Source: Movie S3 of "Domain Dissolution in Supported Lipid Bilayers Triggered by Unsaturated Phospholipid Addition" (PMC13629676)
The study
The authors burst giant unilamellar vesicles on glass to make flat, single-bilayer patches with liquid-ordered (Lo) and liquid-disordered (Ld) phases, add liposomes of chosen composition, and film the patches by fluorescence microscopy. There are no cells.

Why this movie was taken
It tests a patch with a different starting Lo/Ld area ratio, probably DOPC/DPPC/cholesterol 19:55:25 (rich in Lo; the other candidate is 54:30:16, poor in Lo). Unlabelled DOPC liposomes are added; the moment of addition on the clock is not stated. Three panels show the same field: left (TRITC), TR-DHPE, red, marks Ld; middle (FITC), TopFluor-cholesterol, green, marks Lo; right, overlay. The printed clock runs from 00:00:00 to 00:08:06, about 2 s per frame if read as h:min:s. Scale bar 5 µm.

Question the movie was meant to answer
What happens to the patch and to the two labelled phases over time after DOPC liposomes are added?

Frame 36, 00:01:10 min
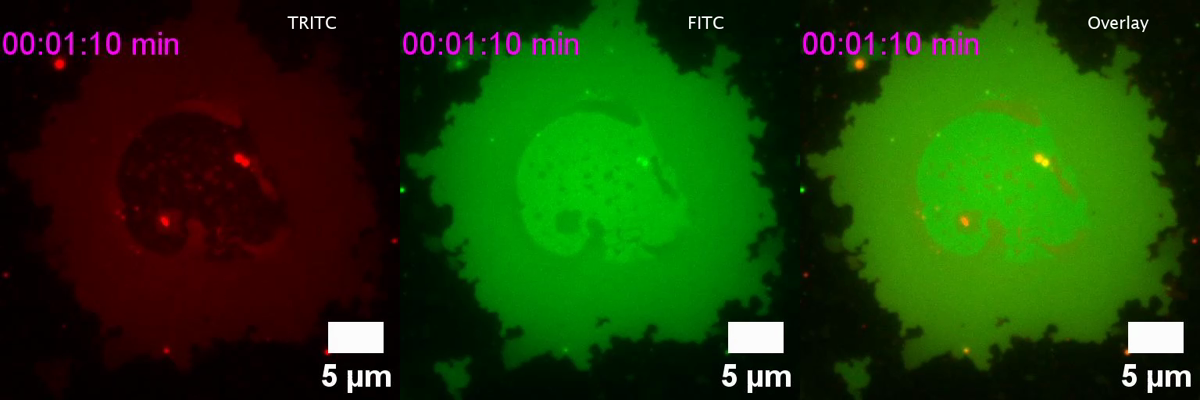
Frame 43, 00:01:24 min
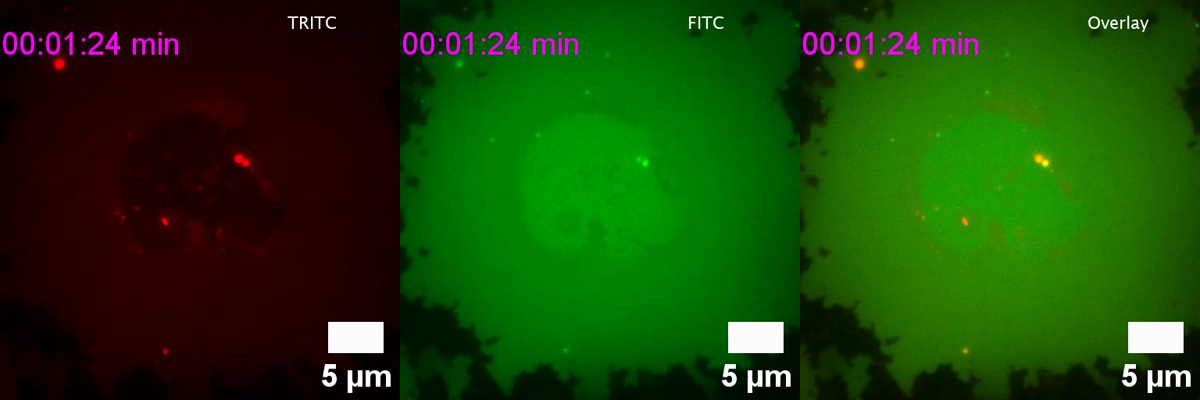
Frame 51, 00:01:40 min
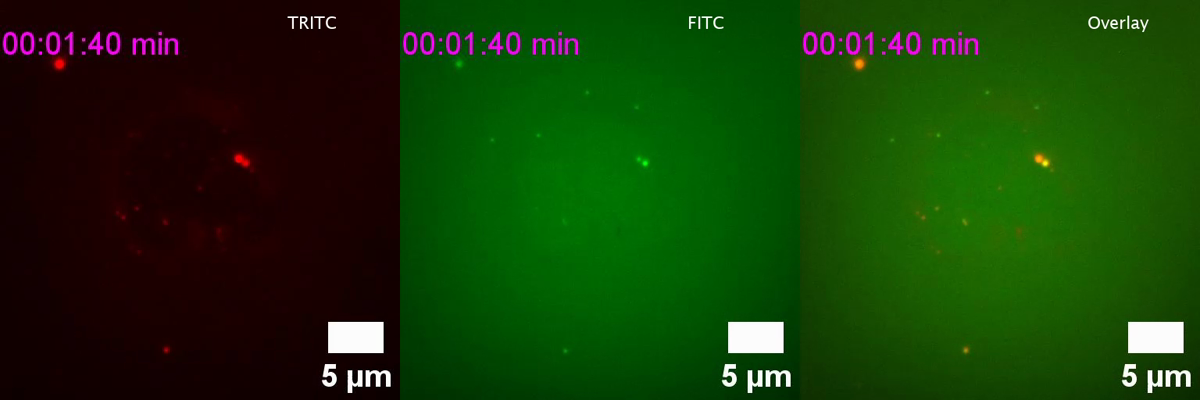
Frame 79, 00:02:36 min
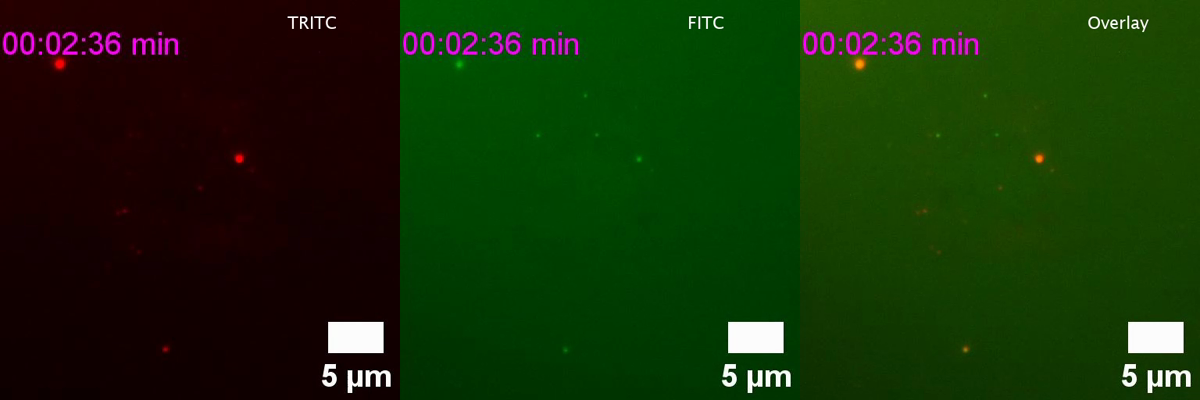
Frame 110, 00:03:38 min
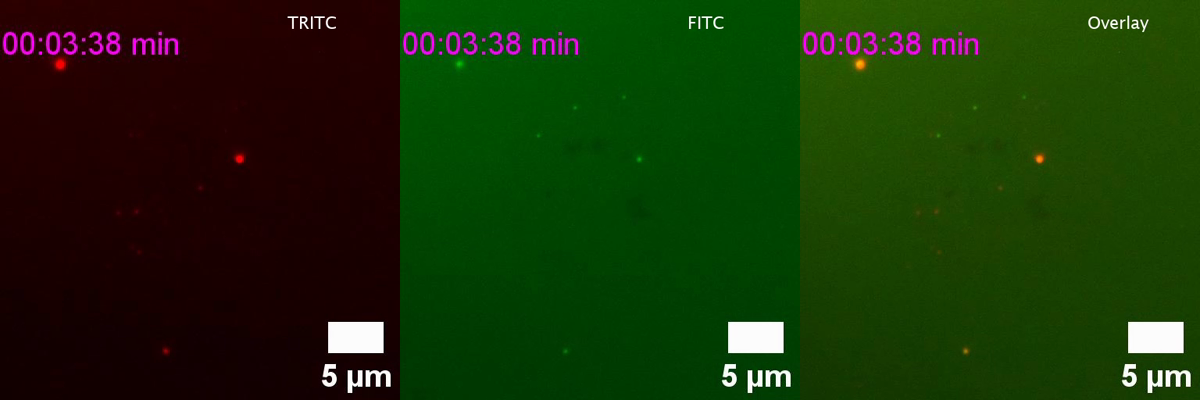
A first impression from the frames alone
TR-DHPE stays for minutes as a ghost of the old Ld band although the same dye had spread quickly into new membrane. Seen: TR-DHPE fills the several-micrometre-wide new margin by 0:40, yet a blurred TR-DHPE ring still marks the old band at 2:36 and a compact remnant stays about 30% enriched until about 2:34. TopFluor-cholesterol loses its sharp boundaries much earlier. Established: at typical supported-bilayer lipid mobility, a band a few micrometres wide should relax in seconds. Fast spreading and slow erasure of one dye suggest two pools. Inference: a slow pool may sit in the glass-facing leaflet, be adsorbed to glass, or be held in folds or adherent membrane. Sterols flip between leaflets quickly but TR-DHPE does not, which could explain why only TR-DHPE leaves a ghost. Slowly dissolving ordered membrane on either side of the band could also confine it.

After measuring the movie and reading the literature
One dye lingers where an old domain was
In one movie, after added lipid dissolves an ordered membrane patch on glass, most red dye spreads within seconds, but a faint red copy of the old disordered band stays in place until about 3 minutes, longer than ordinary diffusion allows; a copy of that exact shape was not confirmed in the paper's other movies, and its cause is untested.

In one of four DOPC-addition movies a band-shaped TR-DHPE ghost outlasts the green domain contrast; none of the five other movies opened confirms that shape. The tests that would decide the cause (leaflet-selective quenching, FRAP on the ghost, a neutral Ld dye) cannot be run on these files.

When DOPC liposomes join this Lo-rich patch, both dyes fill the new membrane; the labelled area grows from about 11 to 17 um equivalent radius between 26 and 78 s. Most TR-DHPE is therefore mobile. Yet the curved Ld band persists. With puncta masked, its upper part is 1.48 times the membrane outside at 84 s, 1.30 at 114 s, 1.14 at 156 s and at background by about 200 s; a lower remnant holds 1.2-1.27 until 156 s. Green on the upper band stays within 0.97-1.05. The first reader is right about the ghost, too long about its end (near 3:18), and too strong on green, whose core fades only at about 2:00.

The pattern is not frozen video, and a glass-stuck spot hardly bleaches. One-pool diffusion at 0.23 um2/s or more removes it by 114 s, whereas 8 grey levels remain; decay fits 0.01-0.05, and synthetic data show that the fit detects fast diffusion. The authors measured 0.50 before and 1.83 after dissolution.

What went against a fixed print: the former Lo core also becomes red-enriched, +10 to +15% against +16 to +24% on former Ld at 114-156 s. In Movie S1 former Lo exceeds former Ld. Movie S3 shows no red-specific excess. The long-lived footprint in the cholera-toxin movie still has a visible green Lo domain, so it is not a ghost after dissolution.

So slow, place-fixed, red-selective retention is seen here; its location is not. Dye appears to redistribute inside the old footprint without equalising outside, and band/outside stays near 1.5 while both fall more than twofold. That leans towards old membrane that stays distinct, over immobile dye on glass. Glass-side dye remains a serious rival: published lower-leaflet diffusion is eightfold slower, though still too fast alone.

The source paper already reports faint remnants of the original patch, even in one-phase DOPC, and a vestigial patch with cholera toxin; Fig. S4 shows this band at 86 s. What is left as new is modest: a timed, dye-compared ghost in one TF-Chol patch, where the text says no such lag was seen.

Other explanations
1. Glass-coupled dye (lower leaflet and/or transient adsorption), about 0.35. For: fixed shape; effective D 0.01-0.05; lower-leaflet D 0.23 against 1.95 in a published bilayer, which also cites transient adsorption; labelled PE prefers the glass side. Against: D = 0.23 alone erases the band in about 15 s; a fixed Ld print does not predict excess in former Lo, and S1 shows more there than in former Ld; decay in 35-45 s means it exchanges.
2. Folds, extra membrane or adherent vesicles, about 0.1. For: puncta lie on the band. Against: excess remains with puncta masked and green does not rise with it (at most 7%).
3. Broad one-pool gradient or illumination dome, about 0.07. It may add to the whole-patch excess (green core still +5.2% at 126 s), but one-pool D of 0.23 or more fails for the band.
4. Compression, bleaching, focus or repeated frames, about 0.03 for the main movie; more of a concern for S1, where red is only 15-60 levels.

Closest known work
Nearest: PMC13629676 (source, opened): the same general effect, a TR-DHPE remnant of the original patch, in a one-phase patch and in the CTxB patch. New here: band-specific, dye-compared timing in a TF-Chol patch, and a bound on effective D.
PMC12087848 (opened, passages): slow lower leaflet (0.23 against 1.95 um2/s) and cited adsorption. Differs: uniform bilayer, DPPE-Atto655; 0.23 is still too fast for this ghost.
PMC13220268 (opened, passages): labelled PE and PS favour the glass-side leaflet. Differs: tail-labelled NBD lipids, fast (NBD-PE 1.8 um2/s), no patch growth.
PMC2680641, PMC9097520 (abstracts only): leaflet fate on SiO2; giant-vesicle patches on glass. Neither abstract states a dye ghost.

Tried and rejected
Frozen frames and stale compression blocks; bleaching by stuck spots; one-pool diffusion at 0.23-1.83 um2/s with synthetic controls; puncta alone (masked); drift. Discarded: other6 numbers of a check (segmented a 303-px speck; replaced by); half-max overlap in other6 (IoU 0.55-0.73), because the edge lies inside the original outline. A check returned nothing and was rerun as a check. Withdrawn: my earlier statement that S1 is a weak repeat of the ghost; a check shows more excess on former Lo than on former Ld. S6's former-Lo figure of +189% at 720 s rests on about 10 levels outside and includes possible stray light, so only its trend is used.

